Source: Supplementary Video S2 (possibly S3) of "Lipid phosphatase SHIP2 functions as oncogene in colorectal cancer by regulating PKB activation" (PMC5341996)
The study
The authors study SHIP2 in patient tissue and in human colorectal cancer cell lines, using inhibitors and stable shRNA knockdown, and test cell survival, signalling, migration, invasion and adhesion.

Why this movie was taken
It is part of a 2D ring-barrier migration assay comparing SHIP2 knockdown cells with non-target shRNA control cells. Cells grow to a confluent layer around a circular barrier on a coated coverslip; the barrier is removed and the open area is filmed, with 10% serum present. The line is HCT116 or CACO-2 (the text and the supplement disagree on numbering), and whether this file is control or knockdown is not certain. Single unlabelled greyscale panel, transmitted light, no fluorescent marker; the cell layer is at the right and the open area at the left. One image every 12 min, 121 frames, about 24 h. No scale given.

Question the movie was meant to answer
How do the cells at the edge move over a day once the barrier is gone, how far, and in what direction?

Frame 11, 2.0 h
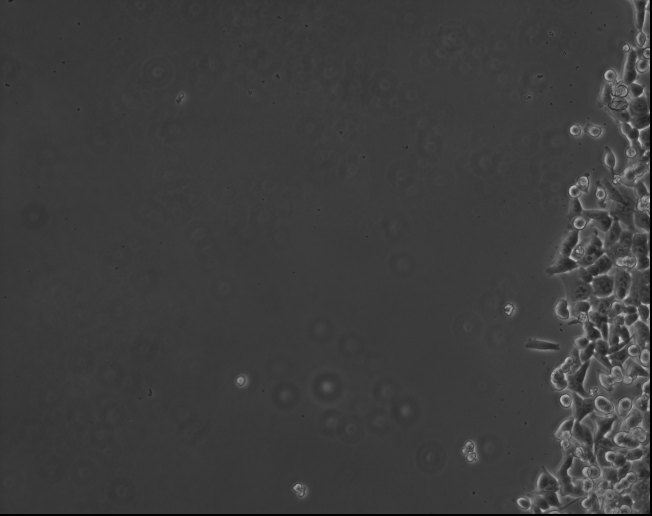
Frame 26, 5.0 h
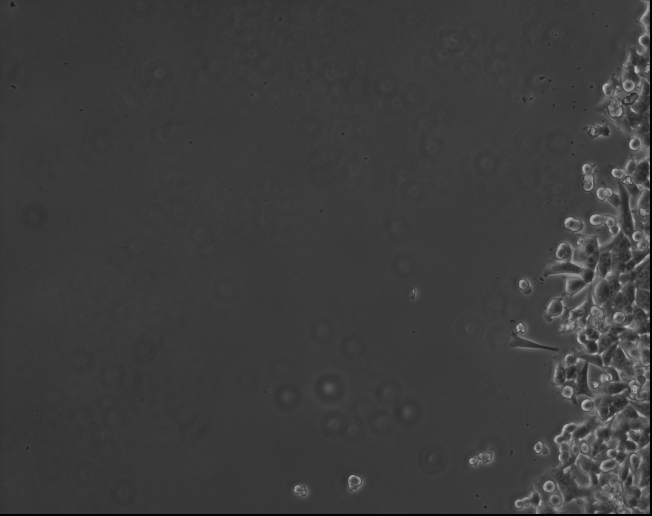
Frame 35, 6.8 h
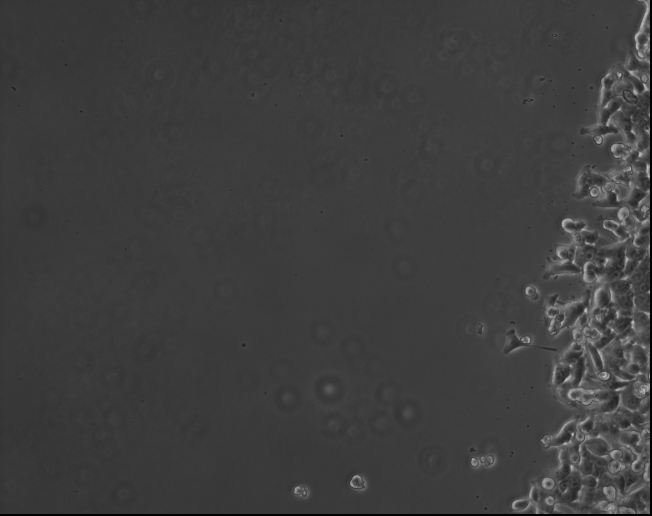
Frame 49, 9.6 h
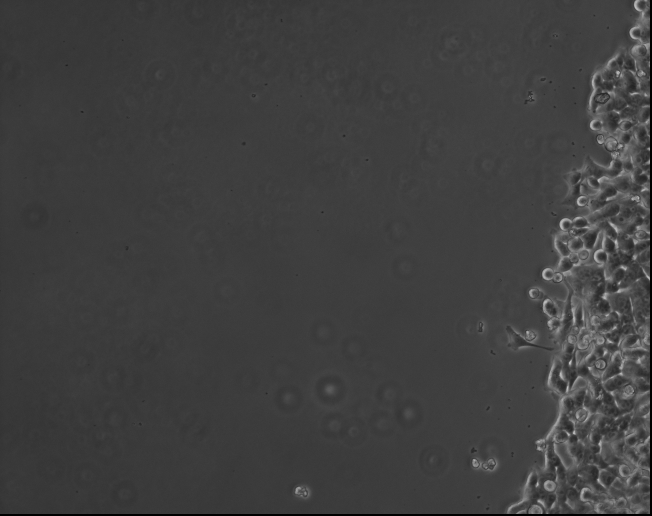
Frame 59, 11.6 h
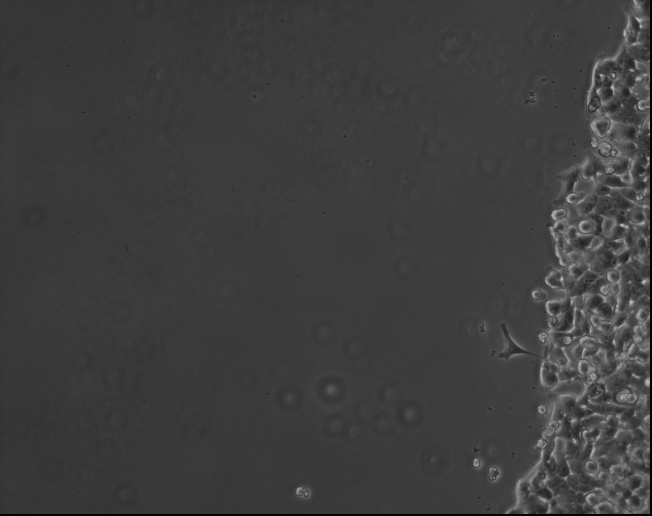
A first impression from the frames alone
The isolated cell appears to pick up a small round body at its front; the body then passes rearward along the cell and reaches the sheet border. The frames show a small bright round body resting ahead of the isolated cell at about 2.6-4.0 h. It lies against the cell's front at 4.8-5.4 h, over the fan and body at 6-9 h, and over the base of the tail at 9.6-10.8 h. A similar body sits at the sheet border at 11.6 h. Between about 7 and 11.6 h it seems to move toward the sheet relative to a stationary particle nearby, so it is not simply left behind as the cell creeps out. The earlier notes do not follow it. Crawling cells are known to carry surface-bound beads rearward with actin flow. Rearward handling of a whole round cell or cell fragment, ending in hand-over to the sheet, would be an unusual version of this. That mechanism is a guess. A weakly attached live cell crawling on its neighbour, or one dragged by a thin tether, would look similar. Its arrival coincides with the first fan formation, so contact might also influence the front.

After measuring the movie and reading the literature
Drifting loose cell sticks briefly to crawling cell
In one movie a loose rounded cell, already drifting through the dish toward the cell sheet, comes to rest against a lone crawling cell for some hours and then slides on to the sheet; its arrival is ordinary drift, and whether the crawling cell helped with the last short slide cannot be told from one event.

One small round body does come to the lone cell ahead of the sheet and does end at the sheet; it is the same body in every frame from 11 to 57. The story that the cell picks it up at its front and passes it rearward does not hold, although one short stretch remains unexplained.

The test that went against my own reading comes first. If plain drift moved the body along the tail, other settled bodies should move at the same time. In frames 46-54 none of the three I tracked did so appreciably, while this body went 10.4 px, in a direction flatter than free drift; body and lobe steps are uncorrelated. So the cause of that stretch is untested. The cell's own core shifted toward the sheet at its start, so a nudge is as likely as anything.

The arrival is clearer. The body was already travelling: its track reaches back to frame 2 in open space, and it moved right and down at 46 degrees in frames 11-22, before touching the cell. Ten of twelve tracks of loose bodies in the open area, this one included, go right and down. In this field that leads to the sheet. A second loose body reached the same stretch of border without touching the cell, and one of three settled bodies, far from any crawling cell, later slid 11 px right and 7 px down with 12 of 12 steps rightward. In s002 loose bodies drift downward although the sheet is at upper left.

Contact mostly means a pause. During frames 36-46 the body stays at the neck and moves slightly forward; over frames 22-46 only 11 of 24 steps are sheetward. Rearward actin flow, which carries beads at about 47 nm/s, should have acted then. In frames 54-57 the body has left the cell and still goes on. The fan is not explained by contact either: the tip widens before the body reaches it.

Sticking itself is seen twice: here, and once in s002, where a body rides on a spindle cell for 4.6 h without rearward passage. The nearest work I opened describes amoebae that pick up and lose particles by chance adhesion. The paper reports only tracks and distances.

Seen: one body, its drift, the pause, the slide. Untested: what moves it in frames 46-54, whether it is dead, and what drives the drift. This concerns one event in one movie and no wider group.

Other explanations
1. The cell's own movement carries or nudges the body in f45-50, about 40% as a contributor. For: cell core shifts right (513.7 to 522.3, f45-49) as the body does. Against: the core then returns left and the body goes on.
2. Active rearward transport on the cell surface, about 8%. For: f46-54 slide is along the cell, faster than any settled body at that time, all 8 steps sheetward. Against: no rearward motion in f36-46; 11 of 24 sheetward steps in f22-46; the motion goes on after separation; coated beads move at 46.6 nm/s, about 33 um per 12 min, against at most 2 px. No scale is given; taking a rounded cell as 12-15 px, this is more than 10 times slower (inferred).
3. Thin tether or pull by border cells at the end, about 15%, mainly f54-57. No tether visible; the sheet edge also advances. Untested.
4. Live weakly attached crawling cell, about 4%: lobed, never spreads. No viability marker, so not excluded.
5. Several bodies replacing one another, below 5%.
6. Contact triggers the fan: not supported, n=1. The tip is clubbed at f16 and f21 and widened at f22, with the body centre 15-22 px away. In s002 a solitary cell fans at f83-89 without new contact, though a fixed debris patch is nearby.

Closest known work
PMC6364505 (opened, passages), nearest: Dictyostelium cells pick up particles on collision by unspecific adhesion (24 of 44 contacts) and may lose them. Same: chance contact, sticking, loss. Differs: amoeba and artificial cargo, dragged along with the cell. Left over here: a human carcinoma line, a loose cell as cargo, one slide toward the sheet; none is established as a new behaviour.
PMC5299216 (opened, passages): 1 um coated beads on Swiss 3T3 lamellipodia go rearward at 46.6 nm/s with actin. Differs: small, coated, trapped, fast, no handover.
PMC13522565 (abstract only): epithelial clearance of apoptotic cells by engulfment in zebrafish embryos; no engulfment seen here.
PMC2518865 (abstract only): virus particles moved along cell protrusions; differs in scale.

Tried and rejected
Body replacement. Stage drift as cause (about 0.5 px). Synchronous drift of settled bodies as the cause of f46-54: tested and not found. A first step statistic (81% right, 85% down of 52 steps) is replaced by the track count of a check, because it mixed in edge changes. s004/s005 gave no common direction (R=0.14, 0.05), but mostly detect sheet changes, so they neither support nor test drift. Debris tracking failed. A search on dish drift found nothing directly relevant.

